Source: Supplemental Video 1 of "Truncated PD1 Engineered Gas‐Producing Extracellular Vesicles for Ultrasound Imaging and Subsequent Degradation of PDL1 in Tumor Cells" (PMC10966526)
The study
The authors make EVs from HEK293T cells, load them with Ca(HCO3)2, intended to release CO2 in acidic compartments, and display on some of them a truncated PD1 (tPD1) fused to the EV protein PTGFRN, designed to bind PDL1. They test these EVs as an ultrasound contrast agent and examine their effects on tumour cells.

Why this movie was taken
It is live imaging of cultured 4T1 mouse breast carcinoma cells transfected with PDL1-GFP (green) and given EVs labelled with DiI (red). Lysosomes are marked with LysoTracker Deep Red (shown yellow) and nuclei with Hoechst (blue). The grey background looks like transmitted light, though the paper does not say so. Single panel. The paper used both control EVs (no engineered protein) and tPD1 EVs; neither the caption nor a label says which this file shows. Frame interval, duration and scale are not given.

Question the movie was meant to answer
After EVs are added, what happens over time to the PDL1-GFP signal, and where are the EVs and PDL1-GFP relative to the lysosomes?

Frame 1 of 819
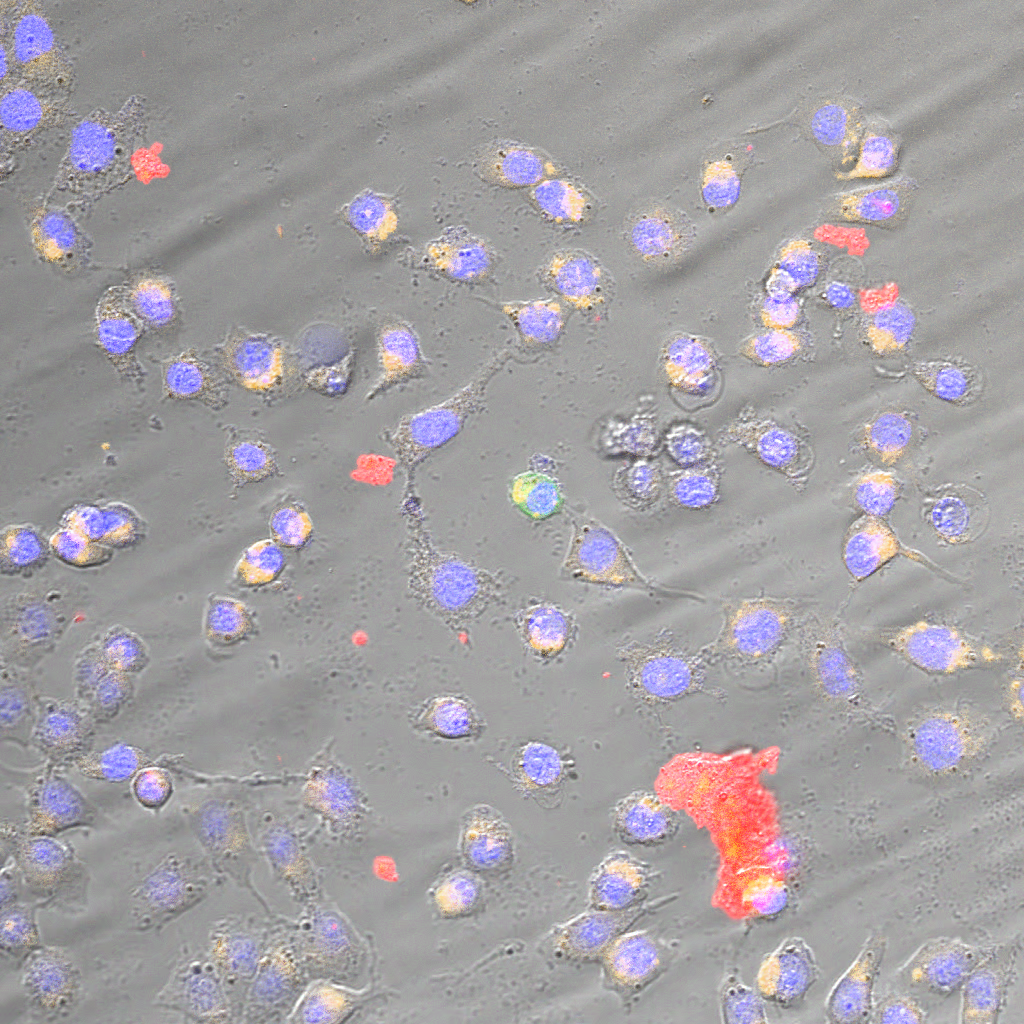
These are 4T1 breast carcinoma cells, loosely spread, most with acidic lysosomes that LysoTracker shows clustered on one side of the Hoechst-stained nucleus. PDL1 is a membrane protein that tumour cells use to engage PD1 and restrain T cells. From other work, it cycles between the surface and endosomes, and CMTM6 helps keep it from being degraded in lysosomes [PMC12153565]. The experiment asks whether EVs, once bound and endocytosed, change that balance; a tPD1 EV could in principle carry PDL1 inward with it, whereas a control EV should lack that specific grip.

At the start, only one cell near the centre is clearly PDL1-GFP positive. Its GFP follows the cell edge, consistent with surface PDL1, and also lies over the lysosome-rich side of the nucleus, where a flat projection cannot separate overlap from delivery. A small granular fragment, probably cell debris, sticks to its outer edge. Most DiI is outside cells in clumps, one larger than a cell and pressed against two nuclei; one cell at the upper right already carries a DiI patch across its nucleus, on or in the cell. Single EVs are too small to resolve, so the clumps are probably EV aggregates or dye precipitate; free DiI aggregates in physiological salt [PMC10100391]. Several cells are rounded or granular with little LysoTracker, so some are probably stressed or dying. Later GFP loss could mean degradation, but also acid quenching, bleaching or leakage.

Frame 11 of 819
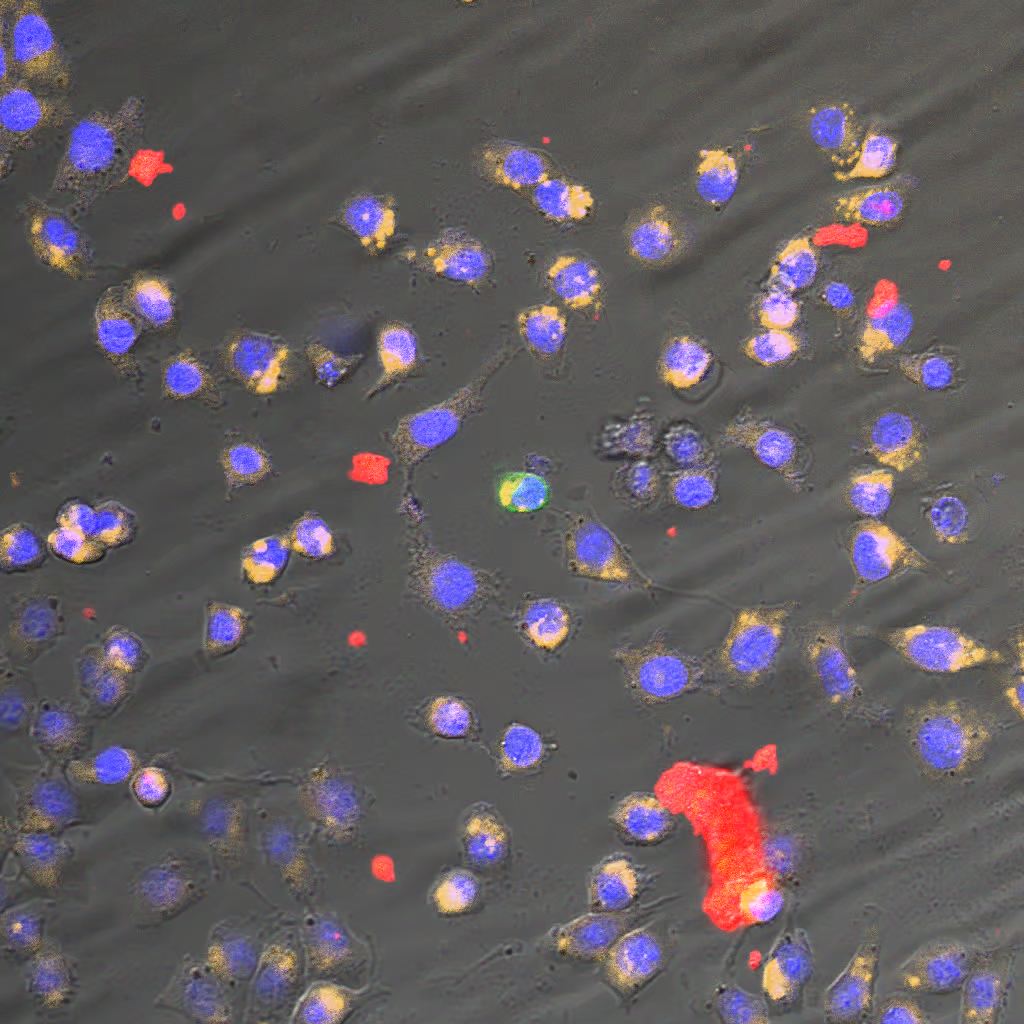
The PDL1-GFP cell still holds PDL1 around its edge, so there is no clear loss of surface PDL1 yet. It has shifted slightly and flattened into an oval, and LysoTracker now dominates the patch beside its nucleus where GFP overlapped it before. That could be lysosomes gathering or GFP dimming there, but it does not show PDL1 being delivered. No DiI is evident on this cell, so nothing here ties its PDL1 to captured EVs.

LysoTracker looks stronger in most cells, including those with no visible DiI. Continued dye loading into acidic compartments is possible, but the darker transmitted-light background also makes every label stand out, so this is not evidence of an EV response.

The DiI material is still mainly extracellular. The largest aggregate has narrowed and drawn off one of the two nuclei it overlapped, with a piece nearly separated, and small new clumps have appeared between cells, probably by drifting or settling. Several cells have crawled or pulled in their edges, so many remain motile.

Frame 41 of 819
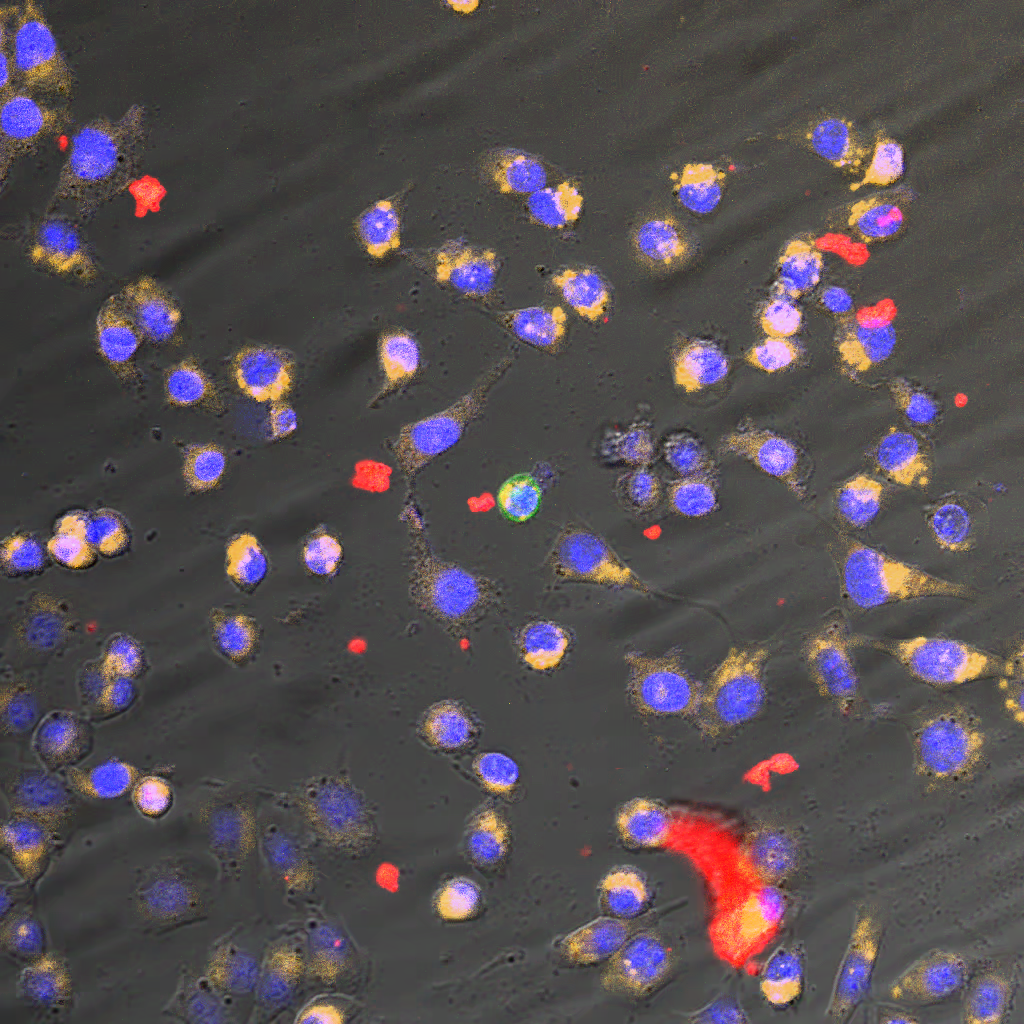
The PDL1-GFP cell still keeps PDL1 at its surface, but it has rounded up from a lobed outline. Its GFP now forms a nearly complete ring that is, if anything, brighter, as expected when a cell contracts and its membrane stands more steeply in view. LysoTracker spots are spread around and over the nucleus instead of only filling one side, which rounding alone could produce by stacking lysosomes above it. GFP inside the ring has not weakened, so nothing points to PDL1 degradation. Loosened adhesion or stress could cause the rounding; nothing here distinguishes them.

A DiI clump appears beside this cell at the same time point as the rounding, close but with no clear overlap with the ring. The order of the two cannot be resolved, and the clump cannot yet be called bound or taken up.

The largest aggregate has bent, its far end now blurred and probably lifted off the focal plane, and its side piece has come free. This fits loose material more than cellular uptake. Elsewhere cells crawl: one near the right side has elongated, its lysosomes clustered between nucleus and tapering end.

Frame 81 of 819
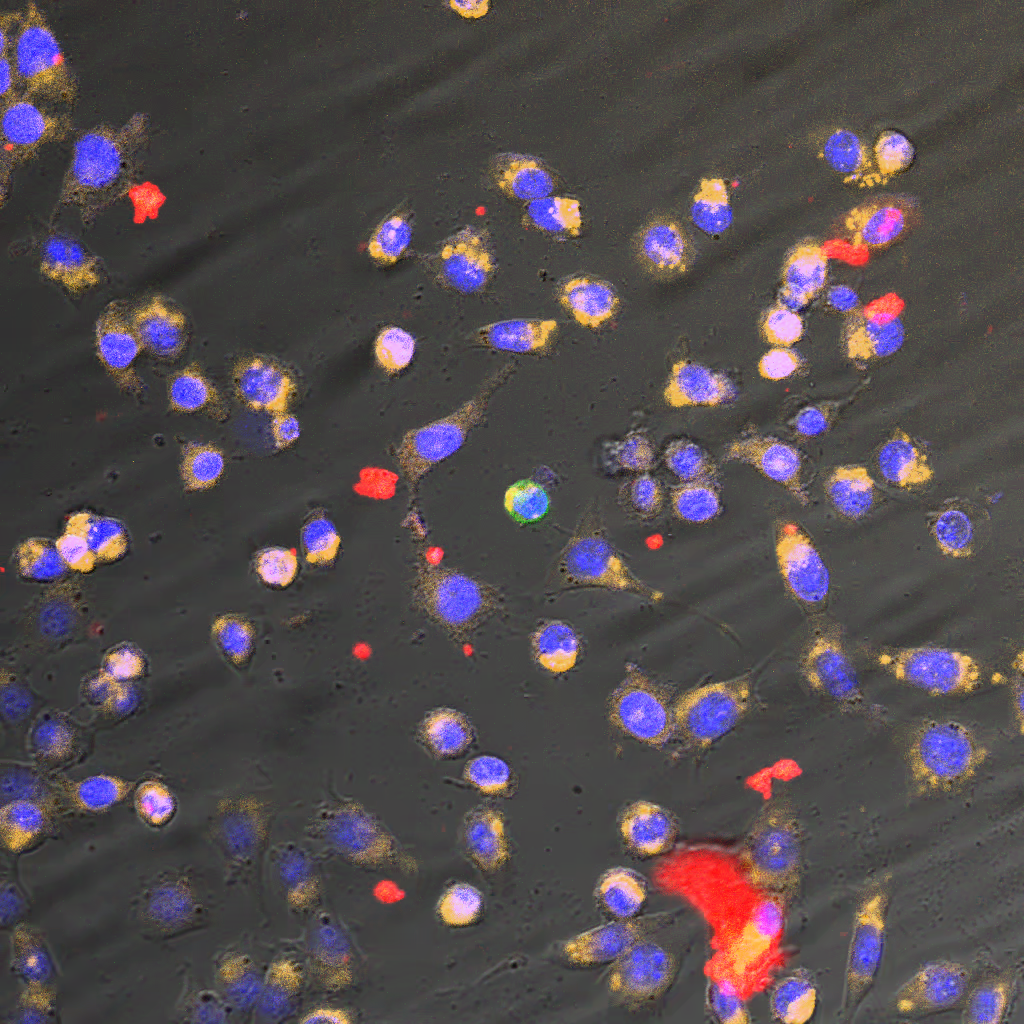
The PDL1-GFP cell stays rounded with PDL1 still at its edge, but its lysosomes have regrouped on one side of the nucleus, where LysoTracker again overlaps GFP. That resembles the starting arrangement, so the earlier scatter was probably a matter of cell shape or orientation. The rim is patchier where LysoTracker overlies it, but its average strength is unchanged, so this does not show PDL1 loss. The DiI clump beside this cell left without carrying GFP away, so there was no lasting capture.

The tapered cell on the right withdrew its long tail and turned. A DiI clump appeared just beyond it, and the cell's lysosome-rich end now meets or overlaps it. This is a better candidate for EV contact, but contact is not uptake, and without GFP it says nothing about PDL1.

At the upper right, the cell that has carried a DiI patch across its nucleus since the start now also gains faint DiI through its cytoplasm, while its lysosomes stay granular. A neighbouring clump touches its margin. Lipid dye spreading from bound material through the cell's membranes fits this even, spotless rise better than endocytosed vesicles. The largest aggregate swung off one cell and briefly touched another, so it remains loosely attached.

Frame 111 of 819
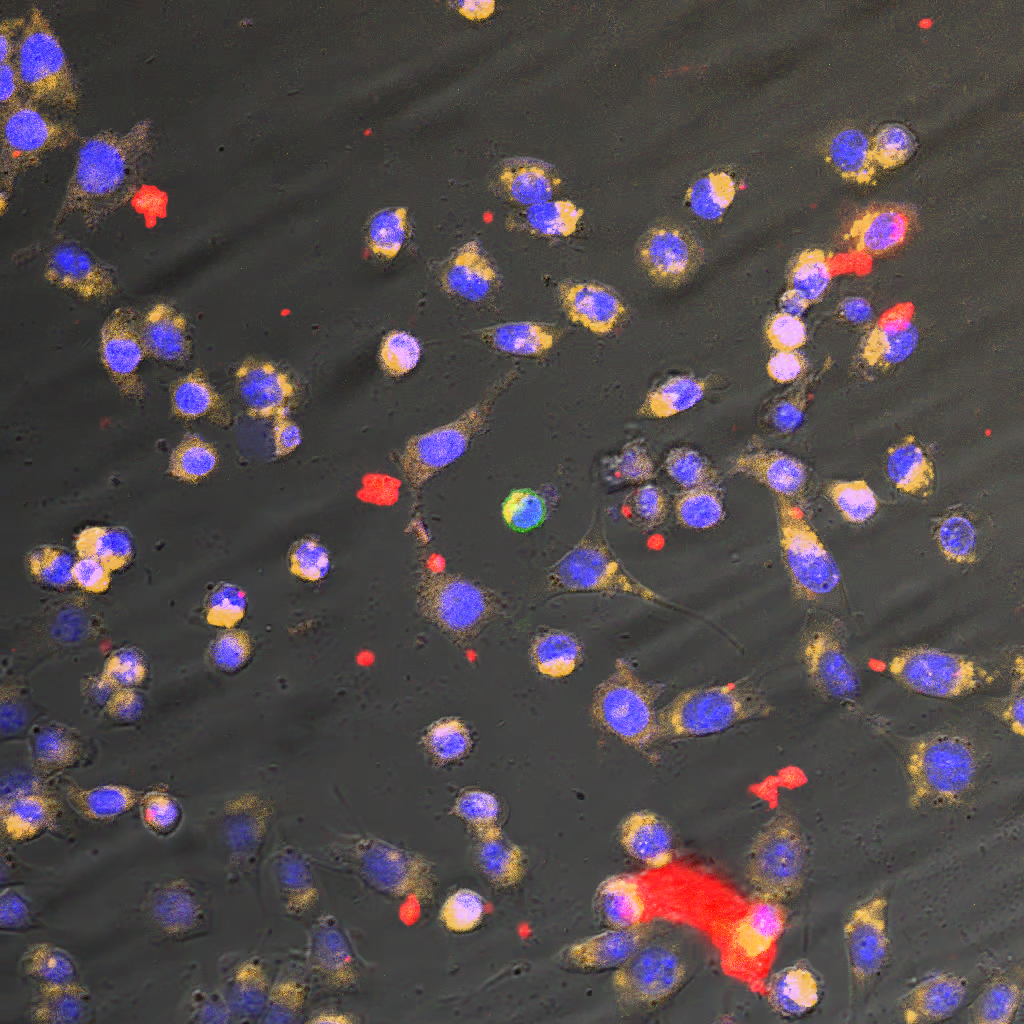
The PDL1-GFP cell remains round and keeps PDL1 at its rim, with lysosomes still on one side of the nucleus and overlapping GFP there. No DiI touches it, so PDL1 handling by this cell appears unchanged and still gives no test of EV-driven removal.

Dye transfer is clearest in the upper-right cell: its DiI patch stays over the nucleus as the cell moves, and DiI keeps rising evenly through the cytoplasm although its lysosomes remain discrete. Spread through membranes explains that better than vesicle delivery.

Elsewhere, contacts have become more persistent. The largest aggregate swung into a round cell and has stayed against it for the last few time points, bridging two cells and overlapping the new cell's nucleus. A patch wider than most cells is probably lying against or above it, not engulfed. The tapered cell on the right keeps its DiI spot at the lysosome-rich end as it shifts, and a rounded cell on the left, which moved quickly beside a neighbour, still has a DiI spot. That favours attachment or uptake over chance overlap, though a flat view cannot place the dye inside lysosomes.

New small DiI clumps lie between and against cells, probably settling or shed from aggregates, so cells are still meeting fresh material.

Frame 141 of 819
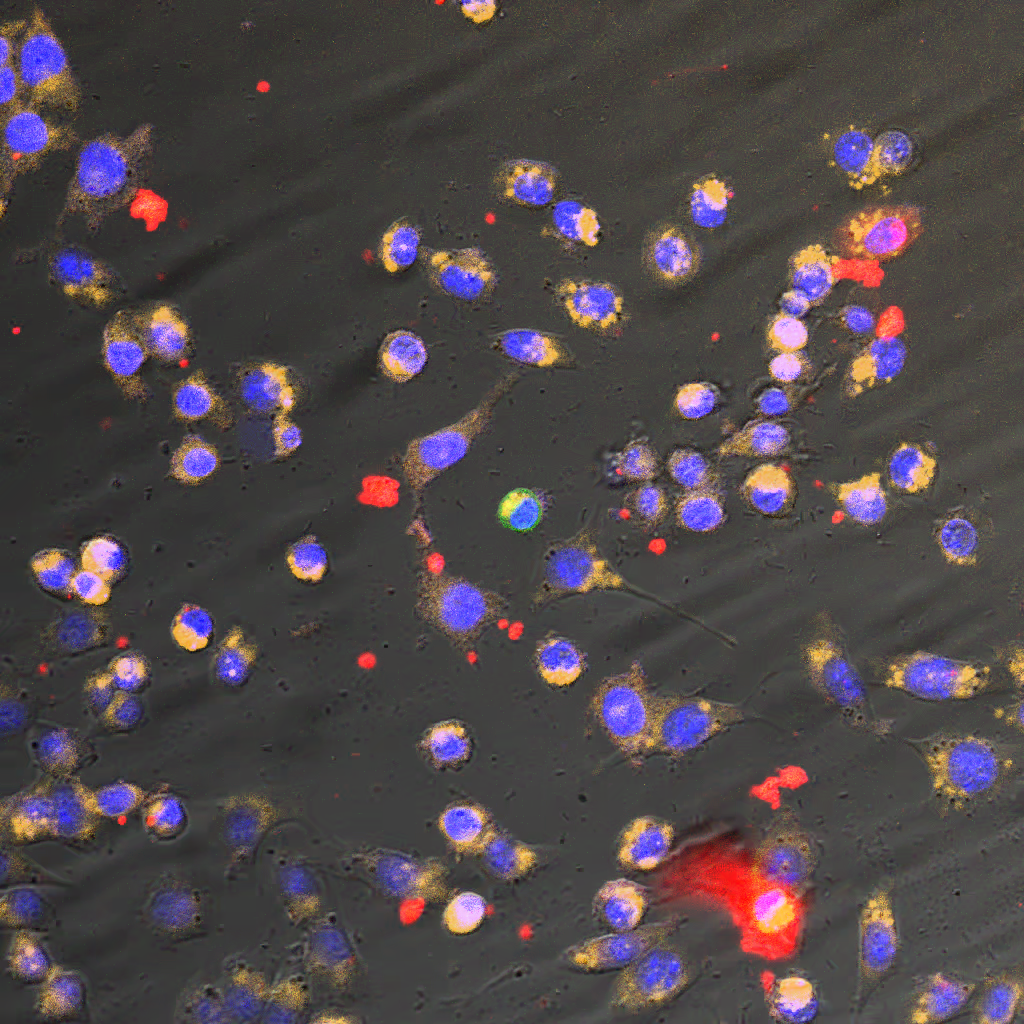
The PDL1-GFP cell is still handling its PDL1 much as before: it stays roundish, keeps GFP at its rim and on the lysosome-rich side of the nucleus, and has no attached DiI clump. Still nothing shows EV-driven PDL1 loss.

Several EV contacts elsewhere proved reversible. The largest aggregate swung onto the upper round cell, then pulled away from both round cells. Its free end blurred, probably by lifting, while the other end stayed on the lysosome-rich cell. The released cells show no obvious DiI residue, so the overlap was mostly material lying over them.

The tapered cell on the right shortened and then quickly rounded beside its neighbours. Its DiI spot did not move inward with the lysosomes: a smaller, dimmer spot remains at the cell margin, as expected of surface-bound material. The moving cell on the left still carries DiI signal near its nucleus, making it the better candidate for retained EV material.

Short dark rods have begun to appear between cells where the medium was almost clear. Their uniform rod shape suggests bacteria, which would be a stress on these cells unrelated to EVs.

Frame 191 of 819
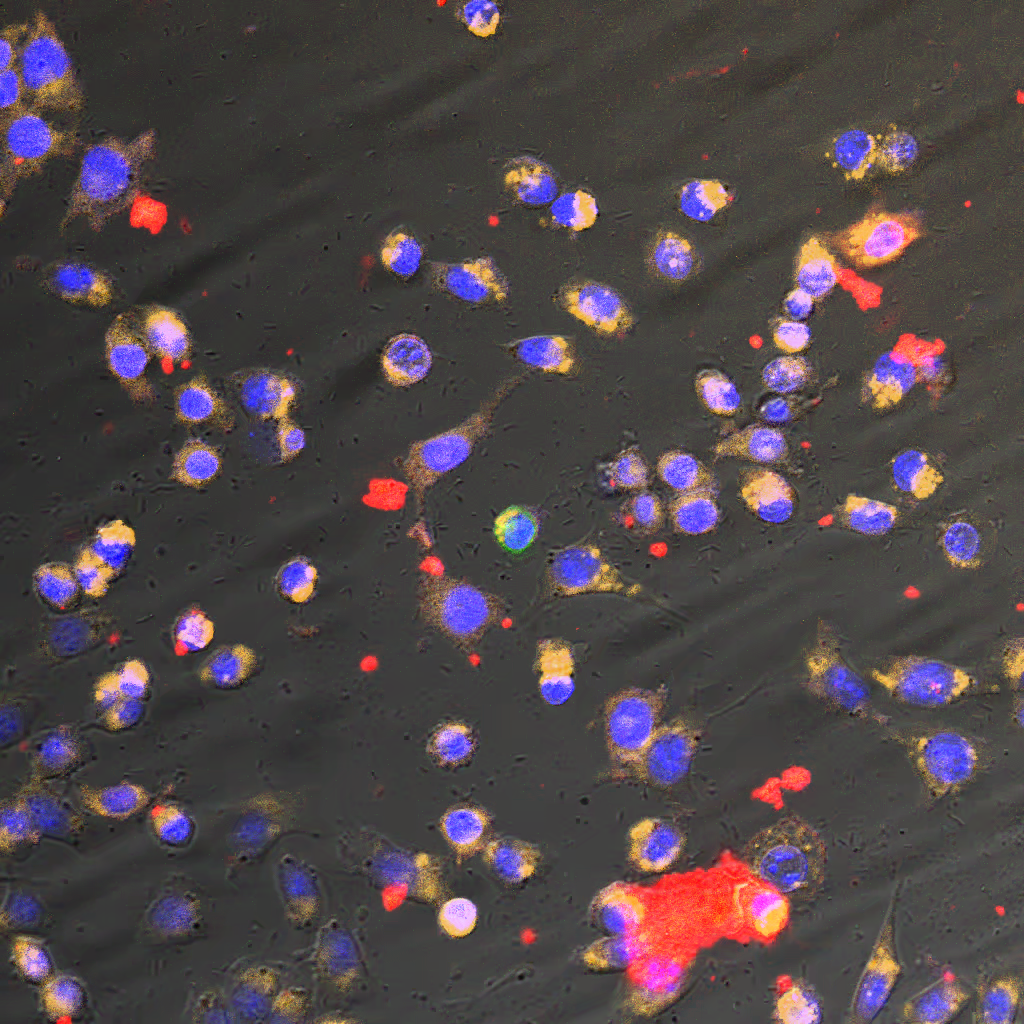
The PDL1-GFP cell keeps PDL1 along its edge at about its earlier strength, with lysosomes on one side of the nucleus and no change in cell size. No DiI clump touches it, so there is neither visible PDL1 loss nor a visible link to EVs.

The upper-right cell, already carrying DiI throughout, now changes in a new way: its LysoTracker spots enlarge, merge and spread around the nucleus. That order, dye spread first and loss of lysosomal pattern later, suggests an injured cell more than one delivering EVs to intact lysosomes.

The largest aggregate stays anchored to the lysosome-rich cell while its free end comes back into focus, briefly meets the upper round cell, then swings down over the lower cells, consistent with passive movement. On the left, the moving cell has run into a second DiI clump, which now sticks to its edge, while its original small DiI signal remains on the opposite side, now clearly marginal. That weakens the case for retention inside. The elongated cell on the right carries small DiI spots over its nucleus through several positions, a better candidate for attachment or uptake.

Below the PDL1-GFP cell, a round cell stretched, pushing lysosomes to one pole and its nucleus to the other. Short rods between cells look more numerous; bacteria are likely and could stress the culture.

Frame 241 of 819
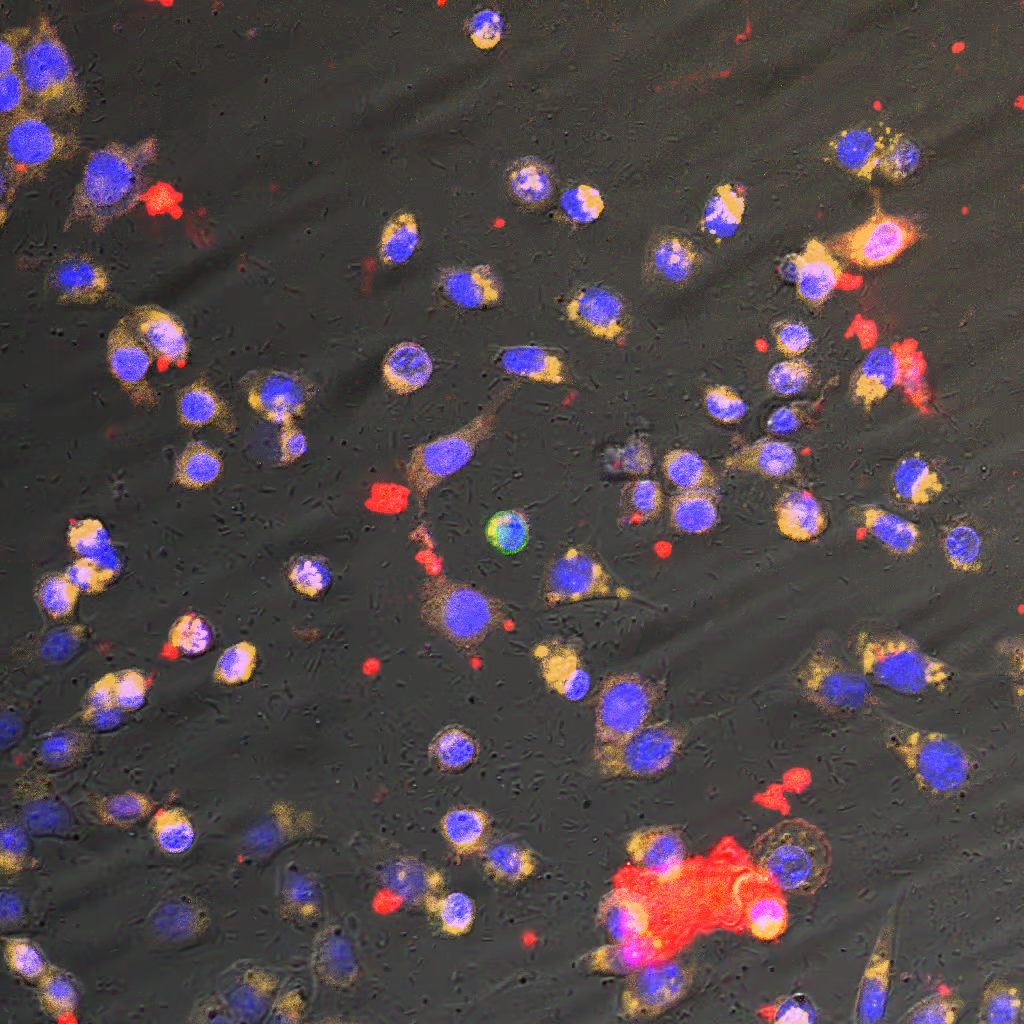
The clearest candidate for EVs taken up as discrete spots is the elongated cell on the right. Its small DiI spots stay with it as it turns and shortens, and they shift from over the nucleus to a row along the nuclear margin beside enlarged lysosomes. Co-movement followed by repositioning fits endosomes carried toward the lysosomal region better than loose debris. Nuclear rotation beneath surface-bound material could look similar, and adjacency is not proof of delivery.

The upper-right cell gives the opposite picture: DiI fills it and LysoTracker now surrounds and overlies the nucleus, so overlap of the two there says little about delivery. Large, discrete LysoTracker bodies also appear in cells without evident DiI, including the stretched cell below the PDL1-GFP cell. Lysosomal fusion or swelling is possible, but CO2 release cannot be inferred.

The PDL1-GFP cell drifts yet keeps its GFP rim at unchanged strength, without contact with a DiI clump. The uptake candidate lacks GFP, so the two halves of the question remain unlinked.

The largest aggregate draws off a lower cell and overlaps the upper round cell again, so that contact remains reversible. The rods between cells keep increasing.

